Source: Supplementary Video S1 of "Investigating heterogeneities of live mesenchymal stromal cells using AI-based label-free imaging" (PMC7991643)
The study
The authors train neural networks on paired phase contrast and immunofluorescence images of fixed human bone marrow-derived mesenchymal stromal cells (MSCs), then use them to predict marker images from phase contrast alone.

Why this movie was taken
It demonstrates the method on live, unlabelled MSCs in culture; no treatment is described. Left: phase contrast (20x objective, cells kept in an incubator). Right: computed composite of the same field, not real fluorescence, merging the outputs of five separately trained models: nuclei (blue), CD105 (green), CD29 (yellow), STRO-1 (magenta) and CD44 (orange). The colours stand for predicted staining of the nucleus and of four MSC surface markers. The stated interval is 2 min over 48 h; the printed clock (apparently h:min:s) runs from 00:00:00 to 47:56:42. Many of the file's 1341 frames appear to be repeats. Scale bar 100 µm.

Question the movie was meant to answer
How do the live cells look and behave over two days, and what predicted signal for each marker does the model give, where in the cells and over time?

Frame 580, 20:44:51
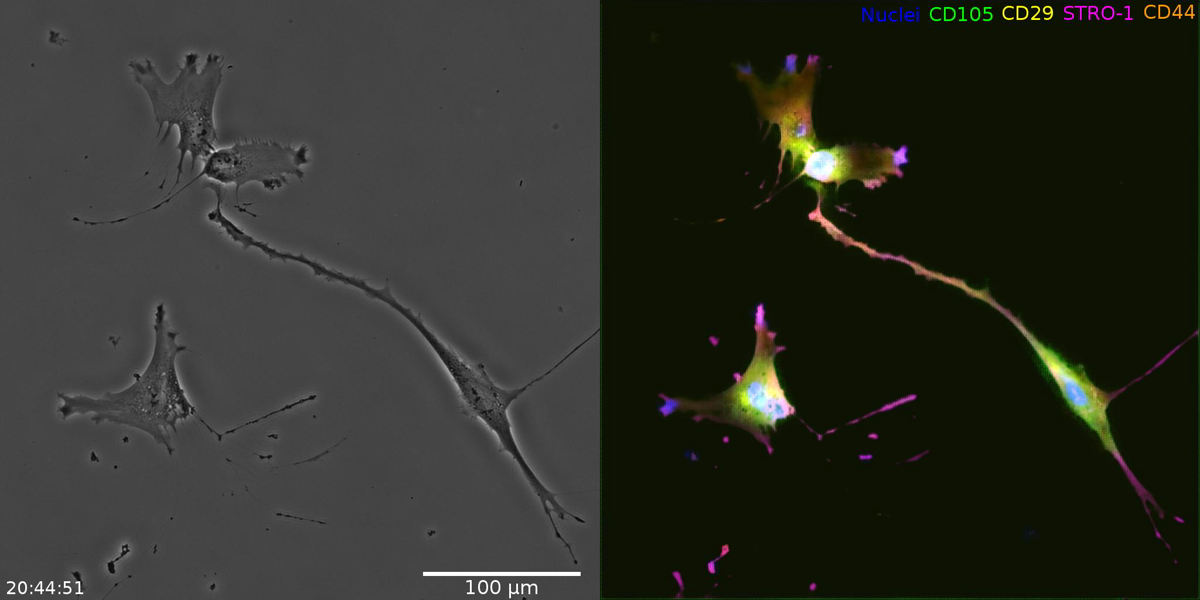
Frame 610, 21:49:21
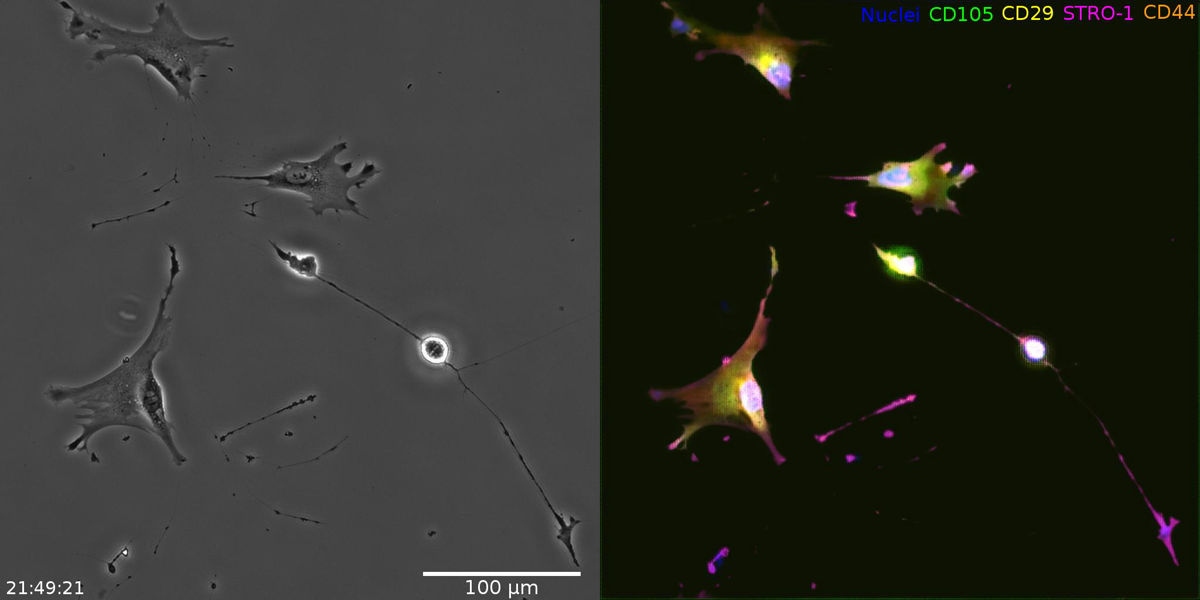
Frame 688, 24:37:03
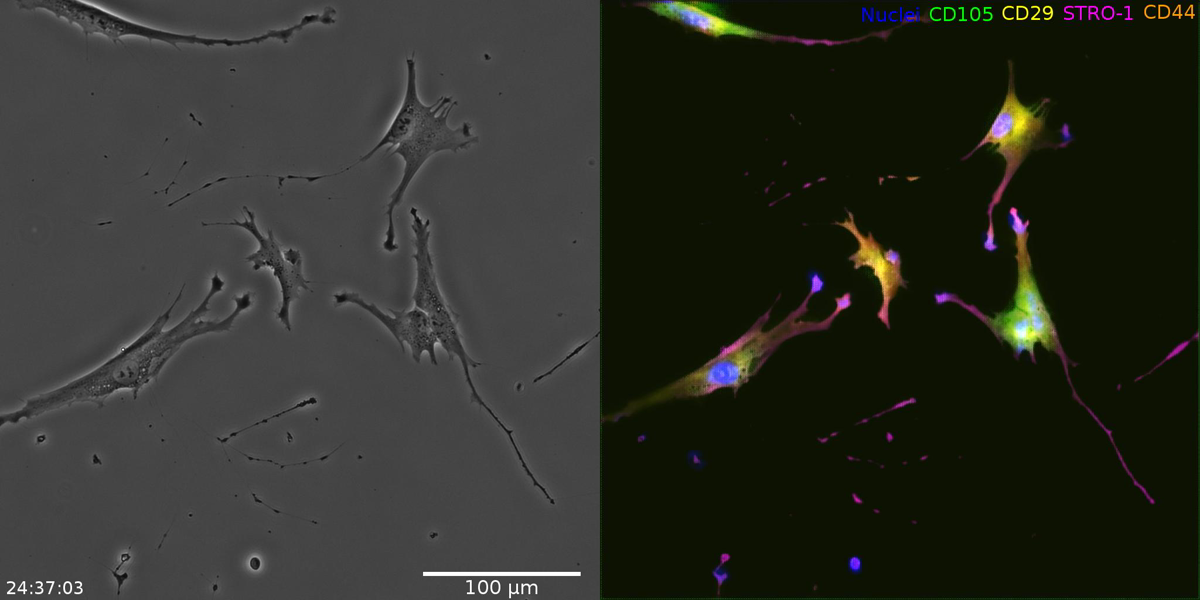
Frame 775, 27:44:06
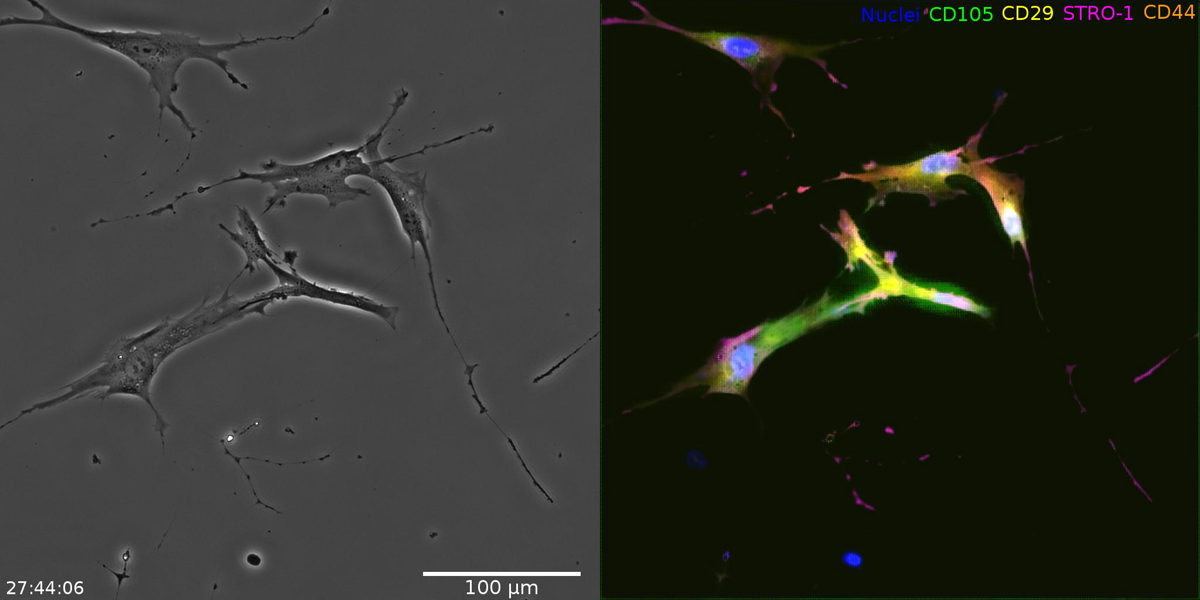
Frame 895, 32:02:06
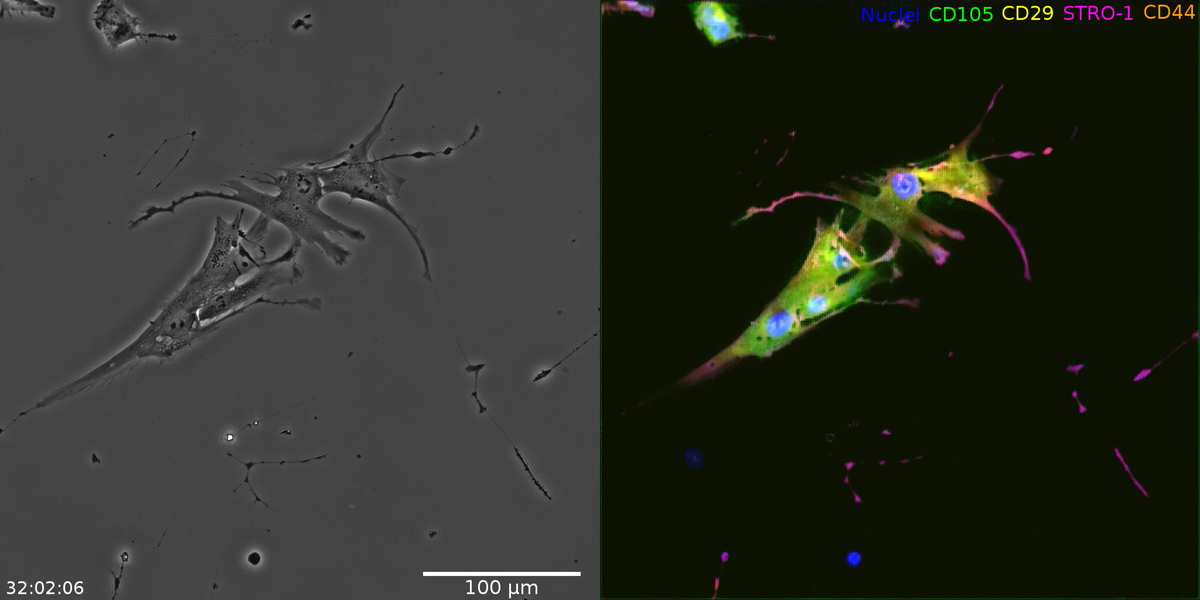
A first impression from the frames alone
A dividing stromal cell sheds a fragment that spreads, ruffles and extends processes for hours, probably an anucleate cytoplast. Seen: while the edge cell body becomes a ball and cleaves into two lobes at 21:55, a second bright mass sits at the far end of the thinned arm. The strand breaks by 22:28. The mass then flattens, grows several processes and touches a neighbour's arm and one edge-cell half (26:00-27:44) before merging visually with that sheet. Both division lobes lie elsewhere and no clear nucleus shows in phase. Established: enucleated cells can polarise and migrate. Inference: incomplete withdrawal of a very long arm before mitosis pinched off cytoplasm that stayed adhesive and protrusive and may have been taken up or joined by relatives. This would be an unplanned route for losing and transferring cytoplasm during division.

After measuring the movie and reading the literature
Dividing cell leaves behind a nucleus-free, active fragment
In one of six divisions filmed, a stromal cell with a very long arm rounded up to divide and the outer arm was pinched off as a piece with no visible nucleus that spread, ruffled and grew processes for hours; what became of it afterwards is less certain.

No DNA dye or membrane label exists for this movie, and only one of six divisions gave a clear large fragment, so cause, frequency and DNA content remain untested.

Adherent cells usually pull in their processes when they round for mitosis, leaving thin fibres. Here a human stromal cell with an arm about 180 µm long did something larger. As the body rounded, the outer arm gathered into its own bright, blebbing mass about 100 µm away, joined by a thread. The body cleaved. Within about half an hour the mass and the daughters had flattened, the mass slightly first, and the thread was gone by about 22:28.

The piece was not small. Halo included, it covered about 1,430 µm² against 1,550-1,830 µm² for the daughter pair at frames 625-628. It ruffled and grew long processes but hardly moved. Phase contrast shows granules and no nucleus, while both daughters show theirs. Against this, the network painted a nucleus-sized blue patch in it until about frame 652; that colour then faded and also marks ruffles, so it tests nothing about DNA. A cytoplast is very likely; a micronucleus is not excluded.

The first reader stopped near 32 h, when the piece seemed to merge with a neighbour. Around frames 889-907 there is indeed no edge between them. By 946 a bright line is visible, and at 994-1003 the neighbour rounds and divides while a granular body lies flat outside it. A granular patch with its own edge and no nucleus appears at 1165-1207 and is narrow and bright by the end. A measured edge signal rises from 21-40 to 76-125 between these periods, but its negative control failed, a granule index did not discriminate, and the tracker failed. The granular body also later carries a tail that had been the neighbour's. Overlap without fusion is the leading reading, at a little over even odds; partial fusion or a second piece left by the neighbour remains possible. Transfer of cytoplasm is not shown.

Of the other five divisions, one left an arm mass at the image edge that cannot be scored; four left thin remnants or processes that rejoined. Movie S2 offers no test.

The passages and figures examined in the source paper do not report the event. The nearest paper opened describes blebbisomes, nucleus-free pieces left by retraction on a severed tube, smaller and not tied to mitosis in the passages read. What remains new is one example at mitotic rounding, its size, and its possible day-long survival. A DNA dye with two differently labelled populations would settle it.

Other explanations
1. Third daughter or nucleated cell. For: model blue at 628-652. Against: formed from a nucleus-free arm before cleavage, two daughter nuclei accounted for, no nucleus in phase. 0.03.
2. Unrelated cell or debris. Against: continuous with the arm at 601-607, tethered until 625. Below 0.01.
3. Large end of the ordinary retraction-fibre continuum, with nothing special about this division. For: five of six divisions gave no clear large piece, and thin remnants are common. Against: spread area near that of the daughter pair, active protrusion. 0.1 as the whole account.
4. Apoptotic body. For: blebbing and brightness at 607-616, and brightness again at 1303-1339. Against: flattens and extends processes for hours. 0.02 for the early piece; late dying is possible.
5. Fate: overlap without fusion 0.55; partial fusion then re-separation, or a second piece left by the lower cell at its own mitosis, 0.3; engulfment or full merger 0.15. For fusion: no edge at 889-907, and the tail joined to the granular body at 955-1003 had been the lower cell's.

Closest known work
Nearest, PMC11906356 (passages read), blebbisomes. Same: a large piece without a definable nucleus stays on the substrate in one retraction event, joined by a membrane nanotube that is severed; seen in normal fibroblasts as well as cancer cells. Different: average 10 µm, up to 20 µm, against 56-116 µm long here; release described as the cell moves away, and no link to mitotic entry in the passages returned; persistent blebbing there, spreading and processes here. Left as new: one example formed at mitotic rounding, this size, and possible day-long persistence.
PMC7619237 (passages read), isomorphic mitosis. Same: elongation opposes mitotic rounding. Different: protrusions are kept and daughters become unequal; no severed fragment in the passages found.
Abstracts only: PMC12341899 and PMC7500557 (deliberately enucleated cells); PMC4552846 (needle-cut pieces bleb); PMC6702736 (cytofission after failed cytokinesis).

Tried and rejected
First segmentation seed locked on debris until 619; reseeded values used. Granule tracker drifted to nucleoli, discarded. Granule index did not distinguish the fragment from nucleated regions, and the edge test's within-cell control failed by catching outer halo; kept only as weak support. Predicted nuclear colour rejected as evidence about DNA. Full uptake rejected as best account by following the body past the first reader's last frame. Edge-clipped second event not scorable. Literature searches were keyword based with weak recall, so absence from print is not established.

